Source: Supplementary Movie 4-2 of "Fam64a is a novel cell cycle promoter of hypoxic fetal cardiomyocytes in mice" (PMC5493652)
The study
The authors isolate cardiomyocytes from fetal mouse ventricles, culture them under low or ambient oxygen, and test how oxygen and the protein Fam64a relate to their division.

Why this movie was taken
It is one of several time-lapse recordings made to follow Fam64a in living cells around division. Embryonic day 15 fetal cardiomyocytes in culture were transduced with a baculovirus carrying wild-type Fam64a tagged with GFP at its C-terminus. Green is Fam64a-GFP. This file shows the GFP channel alone; a companion file (4-1) shows it merged with phase contrast, so cell outlines and chromosomes are not labelled here. Single panel; a white arrow is drawn in the first frame. The printed clock is in hours:minutes, from -1:40 to 6:27, with zero set to the first panel of the matching figure; 40 frames, on average about 12.5 min apart. The scale bar is 30 µm according to the matching figure.

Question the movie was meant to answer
What happens to the Fam64a-GFP signal over time, in level and location, in a fetal cardiomyocyte recorded around division?

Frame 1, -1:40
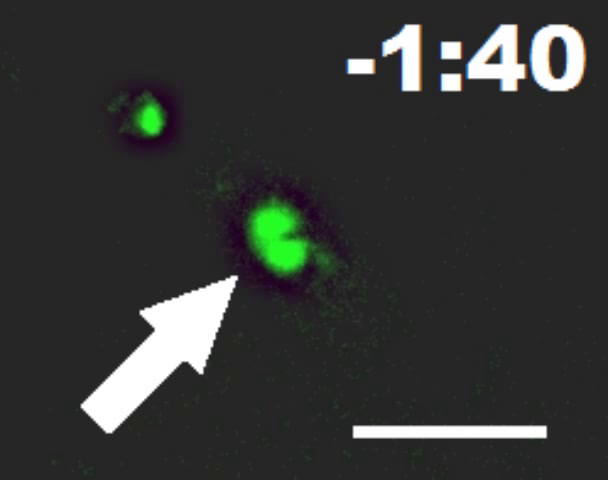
The arrowed fetal cardiomyocyte holds nearly all of its Fam64a-GFP in the nucleus, the state expected of a cell that has not yet entered mitosis. The signal fills a sharply bounded body about 11 µm long, with only a faint haze around it, probably cytoplasm. A deep notch splits this body into two joined lobes, which could be one folded nucleus or two nuclei pressed together; without a DNA label I cannot tell. The phase-contrast companion shows the cell flat and elongated, about 50 µm long, with a refractile droplet about 5 µm across beside the smaller lobe. The smaller, compact bright body nearby lies in a separate rounded, refractile cell, perhaps detached or dying.

Fetal ventricular cardiomyocytes still divide while beating, an ability mostly lost after birth as oxygen rises. In other work, Fam64a (also called PIMREG, CATS or RCS1) is a nuclear protein that accumulates from S phase through G2 and mitosis (PMC5356563), and the ubiquitin ligase APC/C targets it for destruction in each cell cycle (PMC9118685). Because the tagged protein comes from a baculovirus, probably under a constitutive promoter, a sharp fall would more likely reflect degradation than gene shut-off.

The recording tests whether Fam64a spreads out when the nuclear envelope opens, and whether it is lost or returns to daughter nuclei. Over a third of the nucleus is at the display ceiling, so modest changes in level could be hidden.

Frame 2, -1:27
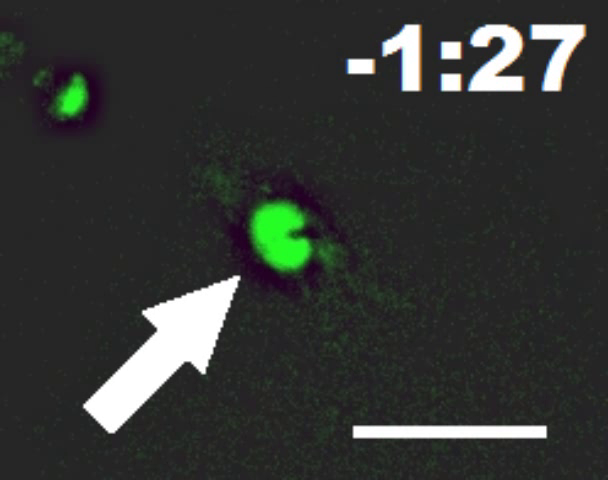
The cardiomyocyte is still keeping Fam64a-GFP inside an intact nucleus. The signal ends at a sharp edge and has not flooded the cytoplasm, so the nuclear envelope has most likely not opened. The two lobes now join broadly along one smooth side, leaving a kidney-shaped body with a narrow cleft. This favours a single indented nucleus over two pressed together, though overlap is not excluded. The cleft may be where the cytoskeleton, the centrosome region or packed organelles press on the envelope; contraction could also reshape it between frames.

Faint patches flank the nucleus along the cell's probable long axis, consistent with a small cytoplasmic pool. The background also rose slightly, so I would not read this as export.

The small bright body moved about 12 µm away in 13 minutes while the arrowed nucleus stayed put. It is therefore separate, and probably a loosely attached cell or remnant rather than part of this cardiomyocyte.

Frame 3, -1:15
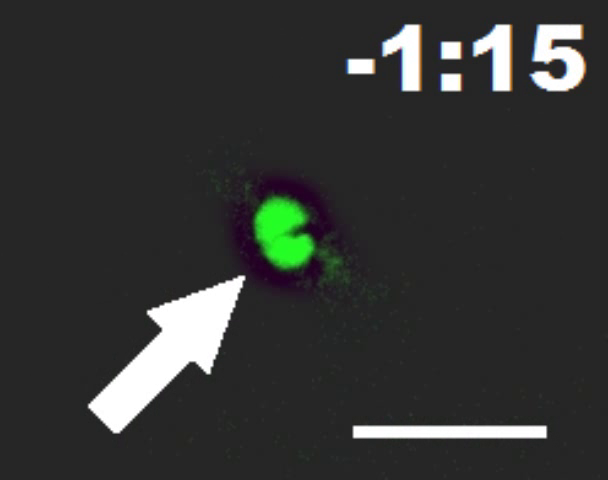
The cardiomyocyte is still in its pre-division state, holding Fam64a-GFP in a sharply bounded nucleus of unchanged size, about 11 µm long, with no flood into the cytoplasm that would signal envelope breakdown. The cleft has opened wider and cuts deeper, and a faint crease now seems to run from its tip toward the opposite side. My earlier leaning toward a single indented nucleus is therefore weaker: a deep fold in one nucleus or two nuclei pressed together both remain possible. The shape has shifted back and forth over 25 minutes, which suggests an envelope being pushed or rotated, perhaps by the cytoskeleton or by beating, rather than steady progress into mitosis.

The faint patches at both ends of the nucleus persist although the background has dropped, so they are probably a real, small cytoplasmic pool of Fam64a-GFP.

The small bright body has left the field, supporting a loosely attached cell or remnant.

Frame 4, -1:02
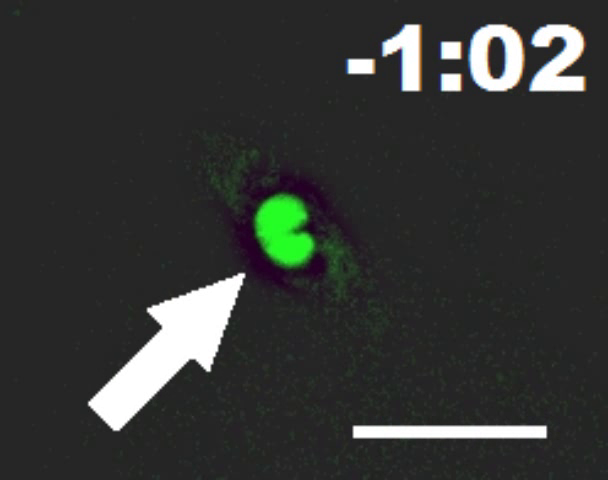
The cardiomyocyte has not visibly moved toward mitosis: its nucleus still holds nearly all of the Fam64a-GFP behind a sharp edge, at the same place and size, so the envelope is most likely still closed. The cleft remains, but the crease beyond its tip has faded and the two lobes join through continuous signal on the far side. That tips the balance slightly back toward one deeply folded nucleus, although saturation could hide a thin boundary between two.

The faint cytoplasmic pool marks only part of the cell. The phase-contrast companion shows it still flat and about 50 µm long, with one narrow end and one broad, fan-shaped end, and without the rounding that commonly accompanies mitotic entry. The faint patches look a little more extended, but the background has risen too, so I do not take this as Fam64a leaving the nucleus. With no clear loss of nuclear signal, there is no sign yet of degradation, though a modest drop would be masked.

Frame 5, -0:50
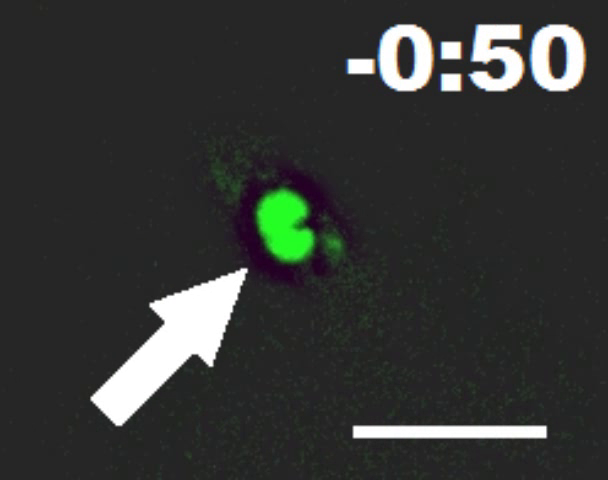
The cardiomyocyte still has its nuclear envelope closed, most likely, because nearly all the Fam64a-GFP remains in the sharply bounded, notched nucleus, unchanged in size. The two lobes stay broadly joined opposite the cleft, as one folded nucleus would, though saturation could still hide a boundary.

The small cytoplasmic signal has become tighter beside the smaller lobe. A patch has been there since -1:40; it is now about 3 µm across and at its brightest, while the faint taper beyond it has mostly gone. The phase-contrast companion shows that the cell end has not shortened: its broad, fan-shaped margin is still fully spread, so early retraction before mitotic rounding is not the cause. The patch sits against the outer edge of the refractile droplet beside the nucleus. It could be cytoplasm crowded around the droplet, tagged protein at its surface, or nuclear light redirected by the droplet; this frame cannot separate these. The patch is too faint to suggest substantial export from the nucleus, and there is no visible sign of degradation.

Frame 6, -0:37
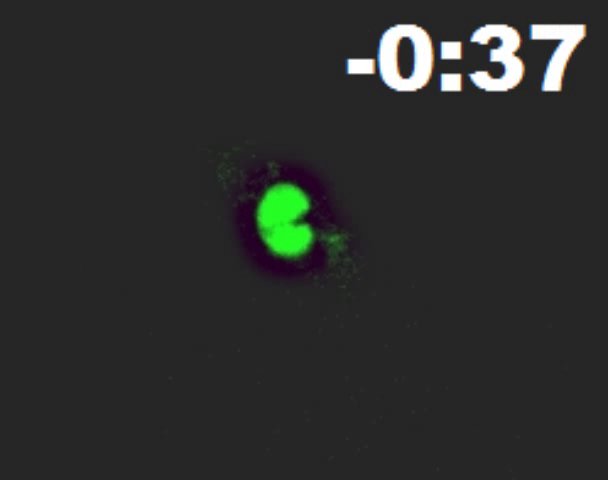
The cardiomyocyte still keeps nearly all its Fam64a-GFP behind a sharp nuclear edge, with size and position essentially unchanged, so the envelope is most likely still closed. A thin, dimmer seam now runs from the tip of the cleft across to the opposite side, where the signal dips slightly at the margin, dividing the body into two lobes. This undercuts my last two notes, which leaned on continuous signal there to favour one folded nucleus: two nuclei pressed together, or one nucleus folded almost through, now fit at least as well. A binucleate cell is plausible, though developing mammalian cardiomyocytes are typically mononucleate (PMC10296973). The seam resembles the crease at -1:15, which then faded, so it is probably a standing boundary that saturation hides intermittently rather than a new split.

The compact patch beside the smaller lobe is dimmer but has stayed in place against the refractile droplet, so it is a standing feature rather than a passing beat. The cell's broad end is still spread in the phase-contrast companion. Nothing yet suggests mitotic entry or Fam64a loss.

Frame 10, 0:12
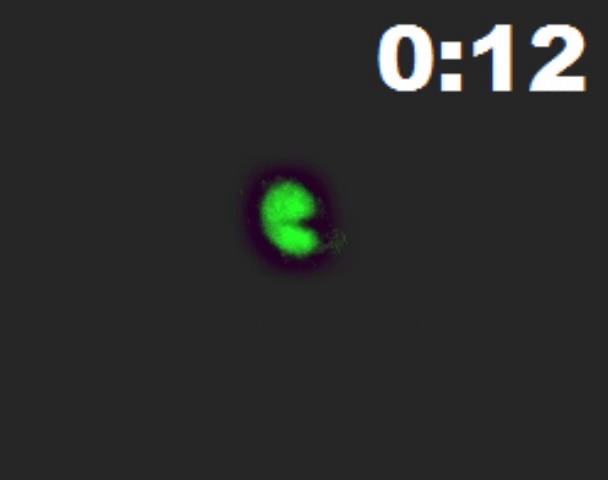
The cardiomyocyte's Fam64a-GFP signal has begun to weaken while staying nuclear. About half of the nucleus was at the display ceiling until -0:12, a third at 0:00 and a tenth now, and the nucleus looks mottled, especially in the larger lobe. The cytoplasm has not brightened in exchange. The compact patch beside the smaller lobe lasted until -0:12, was gone by 0:00, and is now only a wisp, which argues against the nuclear envelope opening and releasing the protein. Because the patch fades with the nucleus while the refractile droplet beside it remains, it was not the droplet's own glow.

The mottling could be early chromatin condensation, which would fit prophase. The phase-contrast companion shows the cell still flat, spread and in focus, so rounding or lifting out of focus does not explain the dimming. Real early loss of Fam64a is possible: a second fetal cardiomyocyte in the study also shows nuclear signal fading before its envelope opens. Lower illumination could contribute, because the background fell too.

With less saturation, the lobes still join opposite the widened cleft, so one deeply folded nucleus is again favoured over my last note's two-nucleus alternative.

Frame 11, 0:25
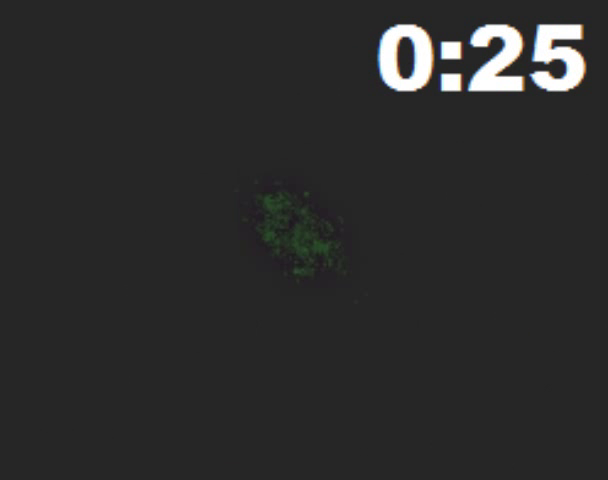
The cardiomyocyte has most likely opened its nuclear envelope and entered mitosis. In 13 minutes the sharply bounded, notched nucleus disappeared, and the Fam64a-GFP still visible forms a faint, grainy cloud about 14 µm by 8 µm, extending past the old nuclear edge. A nuclear pool mixing with cytoplasm would do this. The phase-contrast companion shows that the cell has not rounded: it is still elongated, but its broad end has pulled back, leaving thin, branched retraction fibres, as an adherent cell does on entering mitosis. Protein diluted through the rest of the cell is probably too dim to see.

The 0:12 dimming now fits late prophase better than a simple illumination change. No bright chromosome-shaped structure stands out, so most of the tagged protein does not appear concentrated on condensed chromosomes; the darker gaps are too noisy to call chromosomes.

Dilution and the display cutoff could explain much of the drop. In a fibroblast from the same study, the signal also spreads and dims in a still-flat cell at this step. Degradation may contribute and, if so, would have begun well before the chromosomes separate. Focus loss and cell death are unlikely, because the cell is sharp and intact in phase contrast.

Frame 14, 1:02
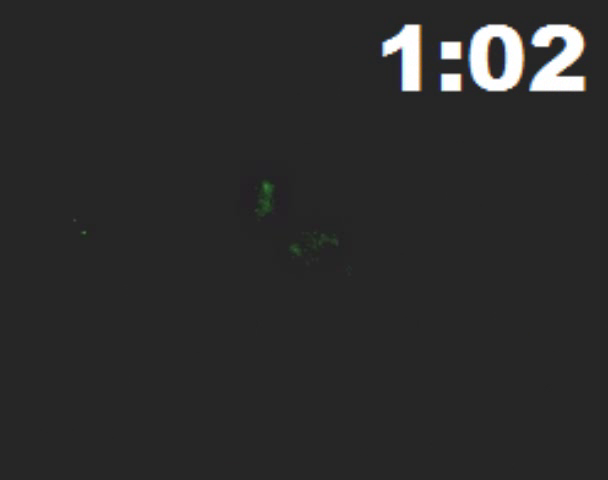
The cardiomyocyte has started to divide, and it lost most of its Fam64a-GFP around anaphase. At 0:37 the diffuse pool was brighter and longer than at 0:25, about 24 µm by 11 µm. By 0:50 it had shrunk to a body about 15 µm by 10 µm with roughly half the visible signal, in a cell that had drawn in but not divided. At 1:02 only about a tenth of the 0:37 signal remains, in two faint bodies 5–7 µm long and 10 µm apart along the cell's long axis. The phase-contrast companion now shows a cleavage furrow, with one remnant on each side, as separating chromosome sets or daughter cytoplasm would give.

The partial recovery at 0:37 shows that part of the 0:25 dimming was not lasting loss; dilution in a thin cell, or a change in detection, explains that part better.

The later drop differs because partition alone should leave two comparably bright halves, as it does at first in the study's dividing fibroblast. Anaphase and the steepest loss fall within the same 12 minutes, so this movie cannot order them. The authors' legend places the disappearance before anaphase in these cells, and the fall by 0:50, before any furrow, fits. Destruction through APC/C, which acts at the metaphase-to-anaphase step and through mitotic exit (PMC2635356), is the likely cause but was not tested here. Whether the remnants are on chromatin is unresolved.

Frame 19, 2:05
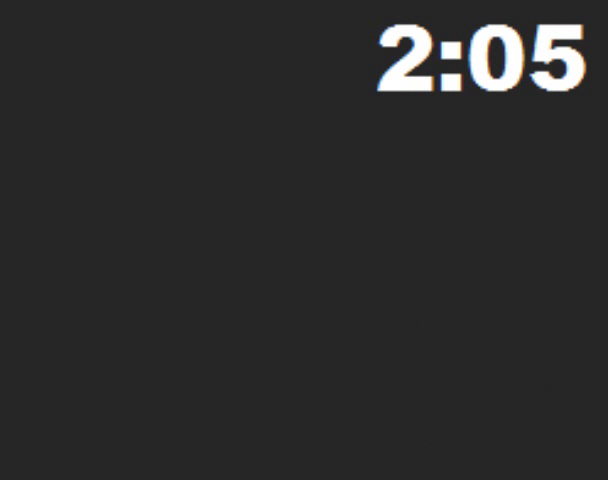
The cardiomyocyte's two daughters have now lost all detectable Fam64a-GFP. The remnants of 1:02 had essentially vanished by 1:15, and nothing reappears through 2:05, so the fall from the diffuse pool at 0:50 took about 25 minutes or less. The phase-contrast companion explains where the protein is not: by 1:15 a deep waist separates two daughters, and by 2:05 both are intact, in focus and starting to re-spread on either side of a clear boundary. A focus shift, detachment or death therefore does not account for the dark field. Photobleaching would normally be more gradual, and partition into two cells should leave bright halves.

Destruction that began before or around anaphase and finished by mitotic exit remains the best explanation. In other work, the Cdh1 form of APC/C is active from late mitosis into G1 and lists Fam64a, as Rcs1, among its substrates (PMC2635356). That could keep the daughters cleared even if the viral promoter still makes new protein; this is inference here.

Reforming nuclei have not visibly regained Fam64a, although the display cutoff could hide a small residue.

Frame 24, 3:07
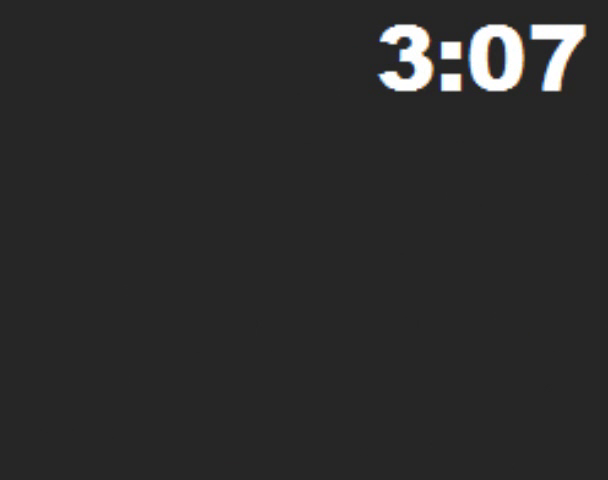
The daughter cardiomyocytes still show no detectable Fam64a-GFP, and nothing reappears in the hour up to 3:07. The loss has now held for nearly two hours since the last remnants faded at about 1:15. The daughters are alive and in view: in the phase-contrast companion one draws out a thin tail at the narrow end, while the other spreads a broad margin again at the opposite end.

The daughters are therefore recovering their interphase shape without rebuilding a visible nuclear pool, even though nuclei normally reform within this time. Fam64a has probably been removed rather than just dispersed by mitosis, since a dispersed but stable nuclear protein would be expected to be re-imported. Continued APC/C activity in G1 would fit, but slow synthesis from the viral construct or slow GFP maturation could also keep the level below the display cutoff.

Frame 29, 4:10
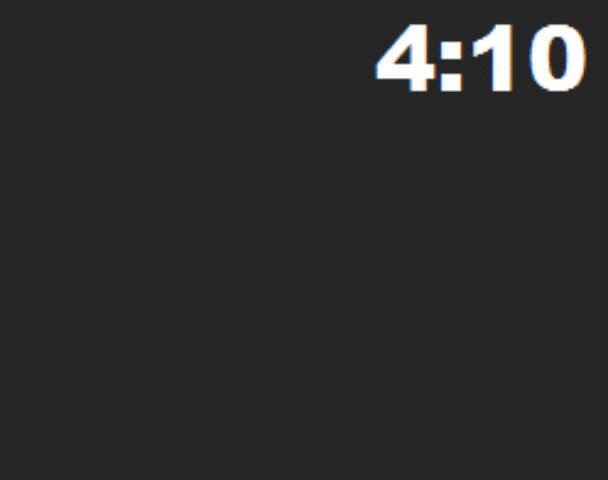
The daughter cardiomyocytes show no visible change in Fam64a-GFP: none rises above the background in any part of the field up to 4:10, about three hours after the last remnants faded. In the phase-contrast companion both daughters stay attached, spread and separated by a distinct boundary.

Any new tagged protein made from the viral construct is therefore not accumulating to a visible level in living cells. Clearance that continues into G1 would do this, as would weak synthesis, and the blank field cannot separate them. The wait is now long compared with GFP maturation, which usually takes about an hour or less, so slow maturation alone, which I raised at 3:07, is a weaker explanation. The field is also almost perfectly uniform, without even the earlier haze, so the display cutoff probably hides any low residue: "undetectable" should not be read as zero.

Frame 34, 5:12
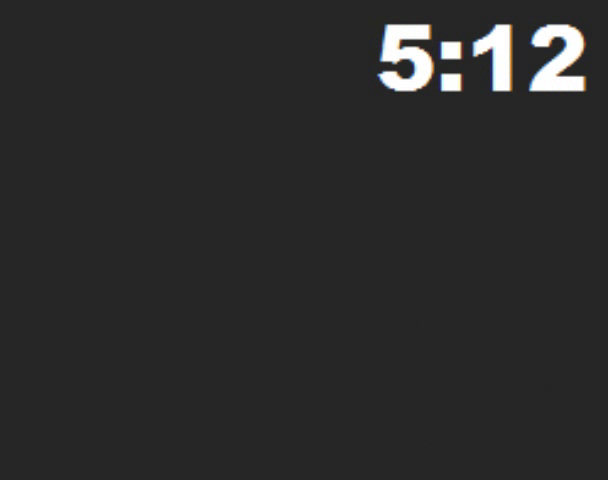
The daughter cardiomyocytes show no visible change in Fam64a-GFP, which stays below detection through 5:12, now about four hours after the last remnants faded. Before division, the parent held a bright, partly saturated nuclear pool for over an hour. The daughters, which the phase-contrast companion shows spread side by side, have thus settled into a lasting low-Fam64a state rather than a brief dip at mitotic exit.

That is what early G1 would be expected to look like if APC/C keeps clearing the protein. In cycling mammalian cells G1 often lasts many hours, so four hours is probably too short to tell whether the daughters would rebuild Fam64a in a later S or G2 phase, or leave the cycle. The blank field, clipped to a uniform level, adds duration but no new evidence on mechanism.

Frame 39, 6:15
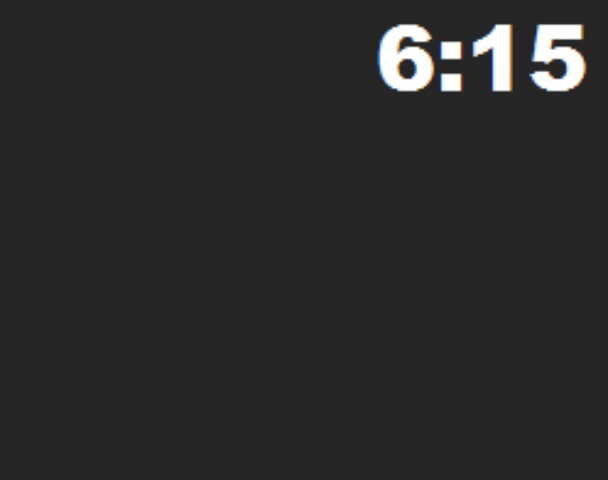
The daughter cardiomyocytes show no visible change in Fam64a-GFP, which stays below detection throughout the field up to 6:15, five hours after the last remnants faded. In the phase-contrast companion both daughters are well spread, and a rounded body, probably the nucleus, stands out in the one carrying the refractile droplet, so a nucleus is probably there without a visible Fam64a pool.

The longer absence says little more about the original fall, because keeping a protein low and removing it quickly are separate problems. Baculovirus does not replicate in mammalian cells (PMC6164903), so its DNA is shared out at division and may be partly lost or silenced; weak resynthesis could therefore help keep daughters dark, alongside continued APC/C activity in G1. Neither dilution nor silencing would by itself clear existing protein in the roughly 25 minutes after 0:50, so rapid destruction around anaphase is still the best explanation for that step.

For this one cell, Fam64a-GFP was nuclear before mitosis, dispersed when the envelope probably opened, then vanished around division without visible return. The mechanism needs a test such as blocking APC/C or the proteasome.

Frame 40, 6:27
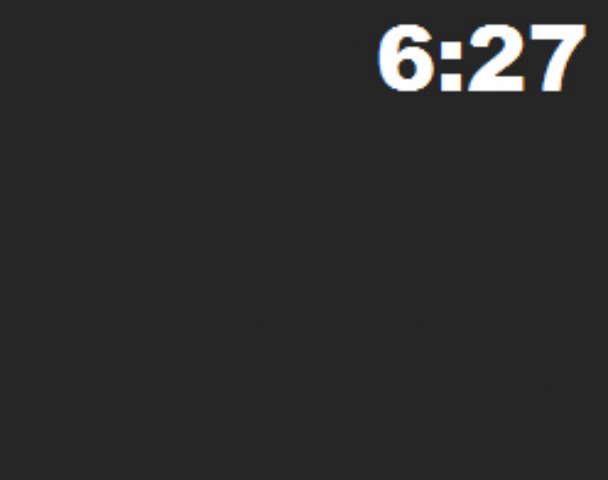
The daughter cardiomyocytes show no visible change in Fam64a-GFP, which is still below detection at 6:27, where the recording ends, a little over five hours after the last remnants faded. The phase-contrast companion shows both daughters intact and spread, still divided by a boundary, so living daughters have not rebuilt a visible nuclear pool by then. The movie stops too early to show whether they would do so on re-entering S or G2 phase, or whether they have left the cycle.

The final interval adds no evidence on mechanism. The informative step remains the loss completed within roughly 25 minutes after 0:50, which rapid destruction around anaphase, probably through APC/C, explains best. The blank field also cannot show what the loss does for the cell; whether clearing Fam64a is needed for daughters to complete or leave the cycle would require a version that resists degradation.

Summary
A fetal cardiomyocyte approaching division keeps Fam64a-GFP in its nucleus; mitosis then opens the nuclear envelope, mixes the protein with the cytoplasm, and the protein is lost around anaphase. From -1:40 to about -0:12, nearly all the signal filled a sharply bounded, deeply notched nucleus in a flat, elongated cell. The nucleus became uneven at 0:00 and dimmer by 0:12. By 0:25 it had given way to a faint, grainy cloud extending past the old nuclear edge, so the envelope had most likely opened, as one end of the cell pulled back. The diffuse pool was brighter at 0:37, but by 0:50 its visible signal had roughly halved in a still undivided cell. By 1:02, when the phase-contrast companion shows a cleavage furrow, only two faint remnants were left, one on each side; these had essentially vanished by 1:15. Nothing visible returned by 6:27, although both daughters stayed intact and re-spread. Other work shows that APC/C targets Fam64a for destruction in each cell cycle (PMC9118685), which fits this timing but was not tested here.

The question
The movie answers most of it. Fam64a-GFP was strongly nuclear before mitosis (-1:40 to about -0:12), dispersed as the cell probably entered mitosis (0:25 to 0:50), fell to near nothing by the time the cell was dividing (1:02 to 1:15), and stayed below detection to 6:27. The phase-contrast companion confirms division and two living daughters in focus, so the absence is not death or defocus. Less certain are the exact mitotic stages, because chromosomes are unlabelled and anaphase falls between two frames; the authors' legend places the disappearance before anaphase. The amounts are also uncertain, because the early nucleus is saturated and the display cutoff hides low signal. Degradation is the best explanation for the fall, but the mechanism needs APC/C or proteasome inhibition.

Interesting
First, the nucleus was deeply notched for over an hour before mitosis, and its cleft and seam changed between frames (-1:40 to -0:37). A refractile droplet beside the smaller lobe, the cytoskeleton, the centrosome region or beating may deform it, or two nuclei may be pressed together. The notch is certain; its cause is not. DNA and lamin labels, with and without a contraction blocker, would test this.

Second, the signal dimmed at 0:25, then partly recovered by 0:37. This probably reflects dilution in a thin cell plus changed detection. A fibroblast in the same study dims in the same way when its envelope opens, then brightens as it rounds up; this cardiomyocyte rounded much less and stayed dim, so some early loss is possible. Z-stacks with an inert, co-expressed fluorescent protein would separate these.

Third, the loss comes earlier relative to division than in that fibroblast, whose two daughters are still bright after separating and fade over the next 20 minutes or so. The cardiomyocyte may start destroying Fam64a sooner, or may simply begin with less, closer to the cutoff. The two faint bodies at 1:02 could be a late-cleared chromatin-bound fraction or residual cytoplasm, a low-confidence choice. A chromatin marker imaged every minute in both cell types, alongside a degradation-resistant Fam64a, would show when the loss starts and whether it requires degradation.

